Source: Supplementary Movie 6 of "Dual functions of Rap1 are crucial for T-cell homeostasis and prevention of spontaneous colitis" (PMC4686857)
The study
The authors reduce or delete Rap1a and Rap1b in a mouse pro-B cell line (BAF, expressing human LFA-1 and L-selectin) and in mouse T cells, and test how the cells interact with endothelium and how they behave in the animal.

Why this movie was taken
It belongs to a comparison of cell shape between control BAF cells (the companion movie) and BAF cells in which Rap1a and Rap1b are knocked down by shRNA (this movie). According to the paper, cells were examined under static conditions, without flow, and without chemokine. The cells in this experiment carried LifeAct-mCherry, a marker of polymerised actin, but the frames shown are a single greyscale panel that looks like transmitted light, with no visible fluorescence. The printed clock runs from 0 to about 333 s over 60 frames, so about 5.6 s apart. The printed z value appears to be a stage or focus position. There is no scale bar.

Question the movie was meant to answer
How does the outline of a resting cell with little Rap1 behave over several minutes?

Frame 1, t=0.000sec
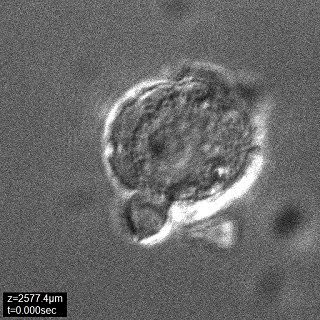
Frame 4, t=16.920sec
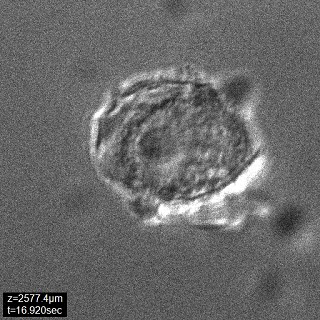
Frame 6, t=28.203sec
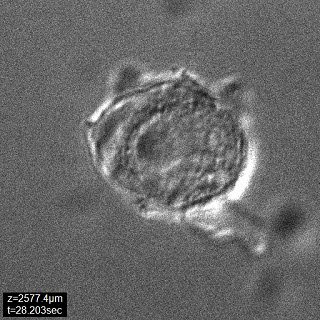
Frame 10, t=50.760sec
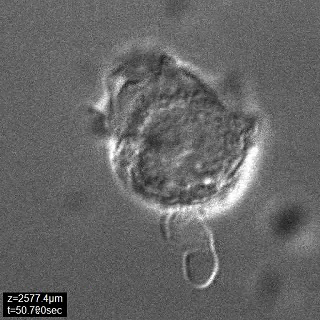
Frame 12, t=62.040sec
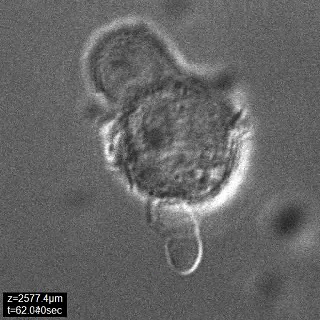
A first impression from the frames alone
Bleb sites advance around the cell in one direction, pause, then run back the other way. Seen: the main in-focus blebs are not placed at random. They run lower left (0 s), left flank (17-28 s), upper left (45-62 s) and upper right (118 s), which is clockwise. One jump back to the left flank follows (141 s), then the lull (about 163-197 s). Next come upper right (203-226 s), top (242-254 s), upper left (271-293 s) and left flank (304 s), which is counter-clockwise. The notes describe neighbouring patches yielding but no ordered sweep or reversal. Established: circulating blebs ('circus movements') occur in other cells when a new bleb peels or tears the cortex at one edge of the last. Inference: low Rap1 may leave a travelling front of weak anchoring, with freshly repaired cortex acting like a refractory zone and a global pause resetting direction. There are only about nine events, in one plane of one cell, and the 141 s bleb breaks the order.

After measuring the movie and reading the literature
No proven order in where blebs appear
In this one cell the bulges recur along one side and late in the movie seem to step one way round the edge, but none of eight event lists was more ordered than shuffled positions, so the claimed sweep and reversal are not demonstrated.

The claim failed the tests it needs, though those tests cannot exclude weak order: 0 of 8 event lists from this one cell is more ordered than shuffled. Repetition in other knockdown cells, cell roll and depth could not be tested.

A cell with little Rap1 throws out blebs. The first reader saw their sites sweep clockwise, pause and return, and proposed a travelling front of weak anchoring with a refractory wake.

The named protrusions are real, and stage and frames are sound. Large blebs favour one arc, left through top to upper right. Their order is another matter. At 17-28 s the flank is creased rather than blebbed; the 45-62 s bleb grows from the top towards the left and is followed by a blurred left bleb, so that stretch runs counter-clockwise. The lull contains out-of-focus projections. Distant blebs coexist at 118, 208 and 293-304 s, and the 321 s bleb returns to the top, inside the reader's interval but off the list.

Shuffling the reader's nine angles gives steps as small in 36% of trials; hand (21 events) and automatic lists (12-47) give p=0.13-0.76. Shuffling keeps the preferred arc. The test finds a simulated clean 12-event sweep and reversal every time, but 76% and 53% of the time with three or six stray blebs.

Against my reading: the late run, upper right to lower left over about 113 s, is visible (4 of 5 steps among the largest events; a run as long appears in 13-16% of shuffles); one summed-run test reached p=0.058; and an insensitive space-time index, which caught 5 of 20 simulated sweeps, was clockwise in frames 26-36 (p=0.003, one of four windows). A brief circus-like bout therefore remains possible.

Control BAF and T567E TEM cells protrude too little to test. The Rap1-null TEM cell shows many simultaneous ruffle-like protrusions; their order was not tested. More blebbing with low Rap1 is the paper's result; my movies are one cell each.

The paper counts and times blebs but gives no positions. Of the papers opened, PMC5532237 is nearest on site choice: geometry selects sites in Dictyostelium. Circulating blebs are known elsewhere, but I found no open paper devoted to them, and two bleb papers were unavailable.

Seen: bleb sites and a late run. Not demonstrated: the clockwise sweep, the empty pause and the ordered reversal. Untested: the refractory front and direction reset.

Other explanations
1. Local neighbour coupling, short circus-like bouts with no fixed direction. For: f49-57, the f9-18 drift, the clockwise f26-36 index. Against: mean step no smaller than shuffled in any list. About 0.22. 2. True circulating front with a refractory zone and a pause that resets direction. For: late run; summed run p=0.058. Against: clockwise half fails, the lull is not empty, distant blebs together, run p=0.13-0.16. About 0.05. 3. Cell roll carrying a weak patch round. Not measured; the dark nuclear spot stays in about the same place by eye. About 0.04. 4. Focus selection alone: an ordered 3D pattern hidden, or a false one made, by one plane. Blurred blebs at f17-22, f30-39 and f57; untestable without z. About 0.04.

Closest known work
Nearest opened: PMC4686857, the source: same cells and blebbing; counts and durations, no positions. PMC5532237 (opened by keyword): shape and membrane tension select bleb sites in Dictyostelium; same question, but moving cells and no passage on circulation matched. PMC4632591 (opened by keyword): model of bleb retraction; no circulation found. PMC3989058 and PMC9337749 (opened by keyword, no match): bleb reviews. PMC11378911 (abstract only): excitable Rho activates ERM then myosin; a possible source of refractoriness, not lymphocytes. PMC2242777 and PMC2064666 tried, not in the collection. Circus movements in other cells are established knowledge; searches found no open paper devoted to them. Left as new: nothing demonstrated.

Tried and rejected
First segmentation took in fixed debris at lower right; the second left a spur, so 105-215 deg (spur and pouch) was left out of the automatic tests. A check gave no output and was redone. The outline drops out at the dim top bleb in f43-48, so its f46 onset is inflated. The 21-event hand list was made after seeing the claim and is not blind; the automatic lists are. Not run: cell-roll tracking, blind scoring, an order test on the Rap1-/- TEM movie, power for nine events. The f26-36 clockwise index (p=0.003) was not taken as a finding: one window of four, blurred protrusions, an insensitive index, and not in the reader's account, which has a lull there.

